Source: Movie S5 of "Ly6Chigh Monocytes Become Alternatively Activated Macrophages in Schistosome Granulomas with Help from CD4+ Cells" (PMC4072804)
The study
The authors infect Cx3cr1-gfp/+ reporter mice with the parasitic worm Schistosoma mansoni, whose eggs lodge in the liver, and use intravital confocal microscopy, flow cytometry and cell transfer to ask where the macrophages around the eggs come from.

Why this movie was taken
It films the exposed liver of a living, anaesthetised infected mouse around an "exposed" egg, meaning one lodged in a blood vessel and not encased in a granuloma. The related experiments were at 8 weeks after infection; this caption gives no age. Green: CX3CR1-GFP+ cells (mainly monocytes and macrophages). Blue: nuclei (Hoechst 33342). Red: autofluorescence of the egg and tissue. Dark areas are sinusoidal vessels. White lines are manually drawn tracks of single GFP+ cells. Single panel, maximum projection of z stacks, 60 frames. The printed clock runs from 00:00:00 to 00:59:00, which suggests 1 min per frame if read as h:min:s, but the caption says 30 s. Scale bar 50 µm.

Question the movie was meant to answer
How do GFP+ cells in the liver behave around an egg that is not enclosed in a granuloma?

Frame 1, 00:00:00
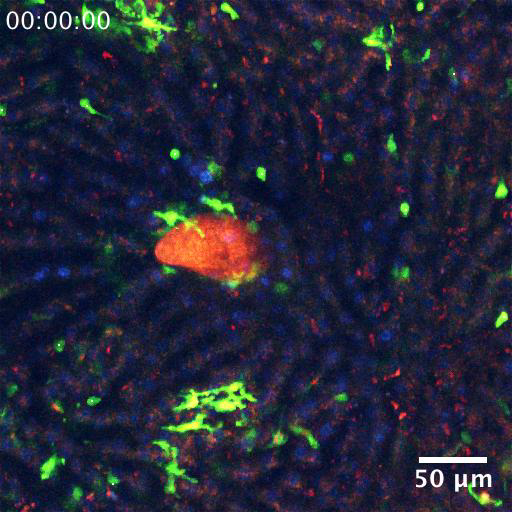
The liver here is dealing with a schistosome egg that portal blood has carried in and wedged in a vessel. Blood normally percolates through the sinusoids, the dark channels between plates of hepatocytes, and monocytes travel with it or crawl along the endothelium. A living egg secretes antigens and, in infected mice generally, becomes walled off by a granuloma of macrophages, eosinophils, T cells and fibroblasts, which shields hepatocytes from egg toxins. CX3CR1-GFP marks mainly monocytes and cells derived from them; resident Kupffer cells are known to express little CX3CR1, so they should be largely invisible. The movie asks whether GFP+ cells patrol past an unwalled egg, stop at it, or gather there.

At this moment the egg is contacted but not enclosed. A handful of GFP+ cells lie along its shell, some elongated and spread as if adhering, while most of its outline has no GFP+ neighbour and no thick cuff of nuclei surrounds it. Small, rounded or tailed cells scattered through the parenchyma are probably monocytes within sinusoids; the tail suggests crawling, but one frame cannot show movement. Branched GFP+ cells clustered away from the egg look more like settled macrophages or dendritic cells, perhaps around another vessel or a lesion out of view.

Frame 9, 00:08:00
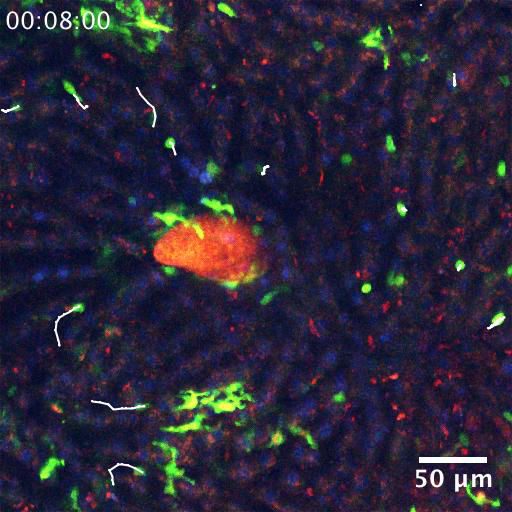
The GFP+ cells fall into two populations: small crawlers in the parenchyma, and larger cells that stay put at the egg and in the branched clusters. Three crawlers on one side of the egg each cover about 40 µm along bent paths, roughly 5 µm/min by the clock or twice that if frames are 30 s apart. Blood would carry them far faster, so they are probably monocytes adhering to and crawling along sinusoidal endothelium. The tailed cell advances with its tail trailing, supporting the earlier reading of crawling.

Their headings are mixed but lean toward the egg: the three long crawlers end about 10–30 µm nearer to it and a newly appearing cell about 30 µm nearer, while the tailed cell and two small cells close to the egg move 5–15 µm away. This could be a weak attraction or simply dark sinusoids that run toward the vessel holding the egg; eight minutes cannot separate them. Cells against the shell barely shift, consistent with firm attachment, and one just off it elongates and shifts slightly. Elsewhere rounded cells appear abruptly and one near the egg fades, perhaps by entering or leaving the imaged depth or the bloodstream. No cuff forms.

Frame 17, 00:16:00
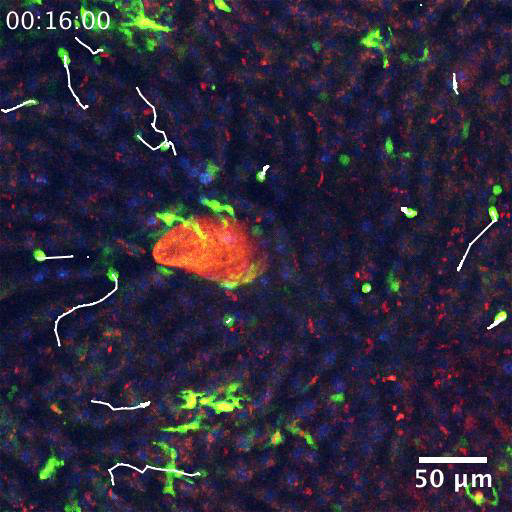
The small GFP+ cells patrol by stop-and-go crawling, so the earlier split into crawlers and stationary cells is too rigid. On the far right, a cell that had lingered runs about 45 µm away from the egg over a few frames; the tailed cell does the opposite, sprinting about 27 µm and then stalling. Such switching probably reflects changing adhesion to sinusoidal endothelium.

The egg still does not dictate direction. One crawler continues to within about 35 µm of its tip, but above it two cells meet, remain together briefly, then separate, one heading away. A brief exchange of signals is possible, as is simply sharing a narrow sinusoid. Another crawler passes through a branched cluster without being retained.

A newly appearing cell moves roughly 20 µm between successive frames, straight along a dark vessel and away from the egg, perhaps helped by flow. The cell near the egg that had faded brightens again in the same place, so it had probably shifted in depth and not entered the blood. One cell appears below the egg and an elongated neighbour disappears, but the attached cells hold their places and no cuff forms.

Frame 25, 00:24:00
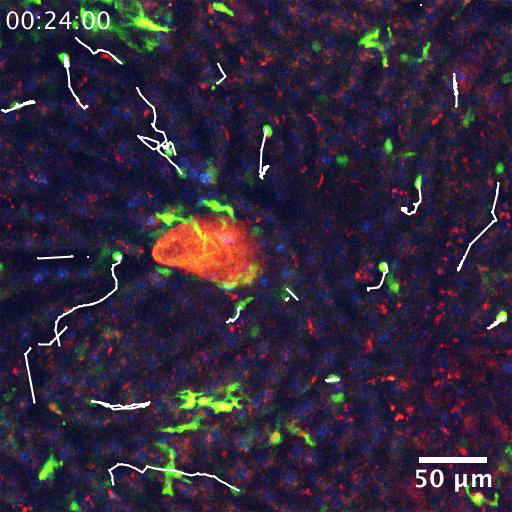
The GFP+ cells keep searching the sinusoids back and forth, and a few nearest the egg now approach or linger. On the egg's left, the crawler covers only about 13 µm more and parks some 25 µm from its tip. Below, a rounded cell elongates and crawls to within roughly 10 µm of the shell, perhaps responding to a local cue. Above, the cell that had left its partner doubles back, and one cell continues toward the egg.

Other cells show no such bias. One that had stalled above the egg suddenly runs about 30 µm away, then stops. A stationary round cell to the right moves beside a neighbour and stays next to it.

Two tracks at the left retrace their paths; such reversals favour active crawling over passive drift. Patrolling monocytes in other vascular beds crawl with or against flow and need the integrin LFA-1 (PMC5742122). The straight mover left of the egg covers about 25 µm more by 00:17, then brakes abruptly and lingers at the edge of the field, so even a cell moving fast along a vessel can arrest again. Attached cells hold, and no cuff forms.

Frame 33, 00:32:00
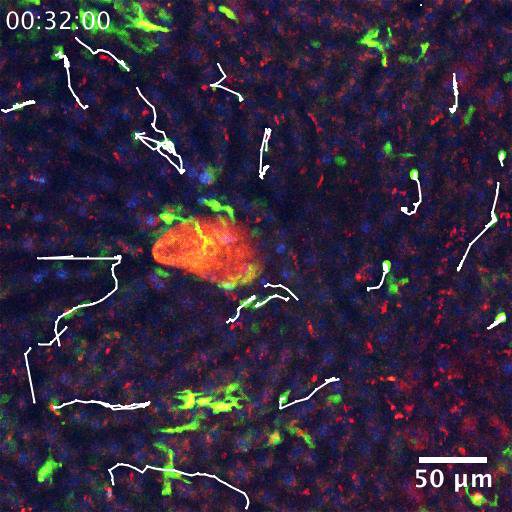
The egg attracts visits from patrolling cells but does not reliably hold them. The crawler parked off its tip stays until about 00:27, then leaves along the dark vessel the earlier straight mover used. It covers about 40 µm between successive frames, then slows and is lost from view, so it probably loosened its adhesion and was helped by flow. Its lingering therefore need not have been a response to the egg. By the end, another elongated cell lies on the curved path that crawler took, suggesting a shared sinusoid guides both.

On the egg's opposite side, two cells approach: one gets to about 10 µm from the shell and is no longer evident, while the other meets the elongated cell already nearby. That contact could carry signals or simply reflect a crowded vessel. Above, one of the pair retreats about 40 µm.

Farther right, a small GFP+ body appears beside the neighbour of the paired round cell, perhaps a process of that cell or part of another one. The shell-attached cells hold, though one now extends its process over about 28 µm of the egg's face, up from about 18 µm at the start, and no cuff forms.

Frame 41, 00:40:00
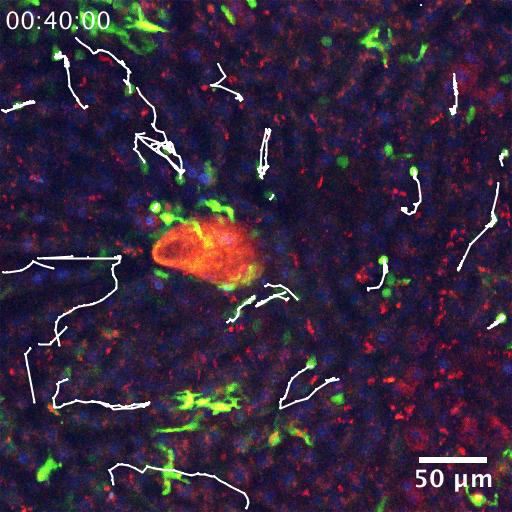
The patrolling cells begin to gather loosely on the egg's upper side, though mostly along routes already used. Both cells of the earlier pair crawl back toward the egg, one to about 30 µm from the shell, and a cell to their right retraces its path the same way. Another enters the path first taken by one of the pair, again suggesting that sinusoids channel them. At 00:38 a rounded GFP+ cell appears within one frame beside a shell-attached one; it may have arrested from flow, held by egg or macrophage signals, or be a visitor that will leave.

Elsewhere the search continues. The cell below the egg turns sharply and crawls about 35 µm up another branch, fastest around 00:34, while one at the far left leaves the field away from the egg.

The paired cell's neighbour on the right resolves into two cells: a bright one rounds up and slips about 6 µm from a dimmer one, while the small GFP+ body beside them stays behind, so that body was not a process of the bright cell. Inside the egg's narrow end the signal dims while its rim stays bright, probably a drift in imaged depth that makes faint appearances less certain. The shell-attached cells hold, and no cuff forms.

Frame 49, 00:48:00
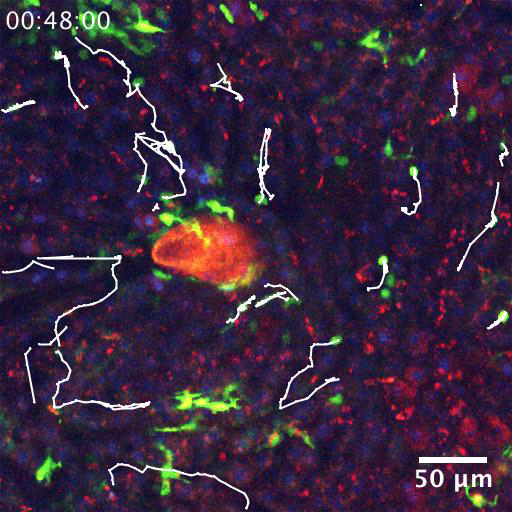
The egg keeps drawing brief visits without building a wall of macrophages. The rounded GFP+ cell beside the shell-attached one stays only about four frames and is gone by 00:42, so it was more likely a visitor than a retained recruit, although it could have slipped out of the imaged depth. One of the earlier pair then crawls into the same neighbourhood, ending about 15 µm from the attached cell. Its former partner moves about 20 µm down a separate path. To their right, two cells converge roughly 25 µm from the shell, where a rounded cell remains. Local egg or macrophage signals may be slowing cells on this side, but converging sinusoids would look similar.

Elsewhere, vessel layout seems to set direction. Below the egg, the crawler continues upward, then turns sharply and leaves sideways. At the far left, a cell crawls about 20 µm up to a path another patroller used, then stops there and dims until barely visible. The bright elongated attached cells hold, while a faint rounded GFP+ cell that had rested against the egg's broad end since the start fades out by 00:48. No cuff forms.

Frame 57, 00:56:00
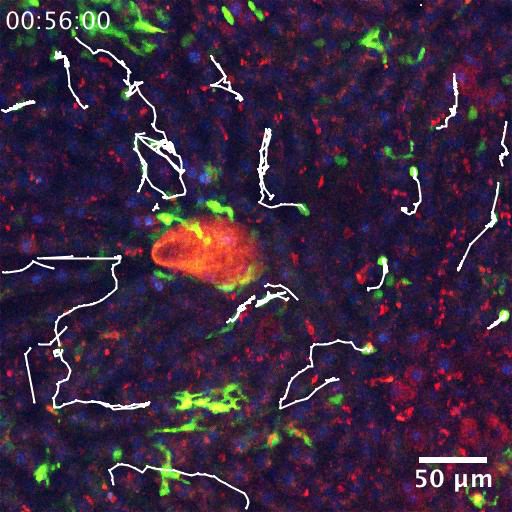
The egg again fails to hold its visitors, and the loose gathering on its upper side comes apart. The rounded GFP+ cell about 25 µm from the shell moves off sideways, slowly at first and then faster, covering some 30 µm and ending elongated. No GFP+ cell remains where those paths converged, so shared vessels now explain that meeting better than slowing by egg signals. The cell that had come near the shell-attached cells also leaves by about 00:52, apparently joining the path its former partner used.

Farther out, the crawler below the egg continues about 25 µm away from it, and two cells at the far right resume movement after pausing, consistent with stop-and-go patrolling. Just below the egg, a cell stretches a thin process away from the shell, perhaps probing along a vessel.

The shell-attached cells remain in place, and no cuff forms. From 00:55 a faint GFP+ patch returns against the broad end of the shell, either a new contact or the faded cell coming back into the imaged depth. The attached cells probably adhered before filming and may be macrophages, but CX3CR1-GFP alone cannot show their origin.

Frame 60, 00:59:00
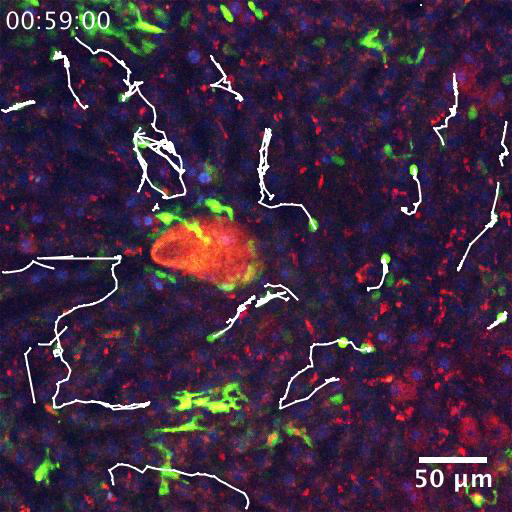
The patrolling cells keep passing the egg without being captured, but contact at the shell itself changes. Along the broad end, the faint GFP+ patch brightens into a strip about 14 µm long lying on the shell by 00:58, and the attached cell under the narrow end now spans about 28 µm instead of 18 µm. These cells may be spreading on the shell, although a small change in imaged depth could also bring more of them into view.

Just below the egg, the cell that had stretched a thin process follows that process and contracts into a compact body at its far end by 00:58–00:59, about 15 µm farther from the shell. So the process was the leading front of a departing cell rather than mere probing, probably an actin-driven protrusion followed by rear retraction. The visitor that left the upper side crawls another 13 µm or so and shortens, still well clear of the shell. Farther below, a bright round cell appears at 00:58 on the path of the departed crawler and stays, perhaps having arrested from flow or entered the imaged depth.

The bright shell-attached cells hold throughout, and no cuff forms. This movie therefore shows a stable adherent minority amid mobile, transient patrollers. Granulomas take days to form, so an hour cannot exclude slow recruitment.

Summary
An egg wedged in a liver vessel can release antigens that, in other work, lead to a granuloma. Here CX3CR1-GFP+ cells, probably monocytes, search the sinusoids around it while a few larger cells, possibly macrophages, stay on the shell. At 00:00 the egg is contacted but not enclosed. By 00:08–00:16 small cells crawl stop-and-go at roughly 5 µm/min by the printed clock, or twice that if frames are 30 s apart, too slow for free blood flow; companion films in the study clock 30 s per frame, and patrolling in microvessels elsewhere runs at about 9–17 µm/min (PMC5742122). The first crawlers mostly end nearer the egg, but through 00:24–00:32 cells double back and visit without staying; one parks about 25 µm from the tip, then leaves, perhaps helped by flow. Around 00:38–00:48 several gather loosely on the upper side, one beside an attached cell for only about four minutes by the clock, and by 00:56 that group has dispersed. From 00:55 to 00:59 a GFP+ strip appears along the broad end of the shell, an attached cell lengthens, and a cell just below the egg moves away behind a leading process. The bright attached cells and branched clusters hold their places, and no cuff forms.

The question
Most small GFP+ cells patrol past this unwalled egg and are not retained, while a few cells remain attached to its shell. The movie answers partly. It shows the behaviour clearly: the same bright attached cells appear at 00:00, 00:32 and 00:59, crawlers approach and leave between 00:24 and 00:32, and the upper gathering forms and dissolves from 00:38 to 00:56. It does not show whether the egg biases their movement: four of seven measured cells approached in the first eight minutes, but sinusoids running toward the vessel could explain that, and the companion film of an uninfected liver also shows crawlers reversing beside settled GFP+ cells. The imaged depth probably drifts, so faint cells that appear or vanish are uncertain. With one egg, an hour at most and an uncertain frame interval, it cannot exclude slow recruitment. The egg's maturity is unknown too: implanted in zebrafish larvae, immature S. mansoni eggs recruit few macrophages while mature ones provoke granulomas within days (PMC7815046). GFP alone cannot establish the attached cells' origin, although most hepatic macrophages in infected reporter mice are GFP+ and few are in uninfected ones (PMC4140849).

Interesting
1. Attached cells remodel while holding their places. A GFP+ process across the egg reaches about 18 µm at 00:00 and about 28 µm from 00:28 to 00:48, forked at 00:32, then about 20 µm at 00:52. In the last frames another attached cell lengthens and a new strip lies along the broad end. They may be sampling the shell. Confidence is low to moderate, since depth drift could mimic this; high-resolution z stacks with a membrane reporter would test it.

2. Different cells reuse the same paths, and some reverse along them, notably left of and above the egg. One cell rushes down a vessel and then brakes near the field edge, and a later one rushes down the same vessel. Sinusoids probably guide them, and reversals suggest crawling that need not follow flow. Confidence is moderate; labelling endothelium and plasma, then blocking LFA-1, would test guidance and adhesion.

3. Long arrests also occur far from the egg. To its right, a rounded cell and a dim neighbour barely move from 00:32 to 00:59, while a third, bright cell slips only about 13 µm from them. Stopping may therefore reflect local endothelial or Kupffer cell contacts more than egg signals. Confidence is high for the arrests, low for the cause; Kupffer cell labelling and dwell times compared between infected and uninfected livers would test it.

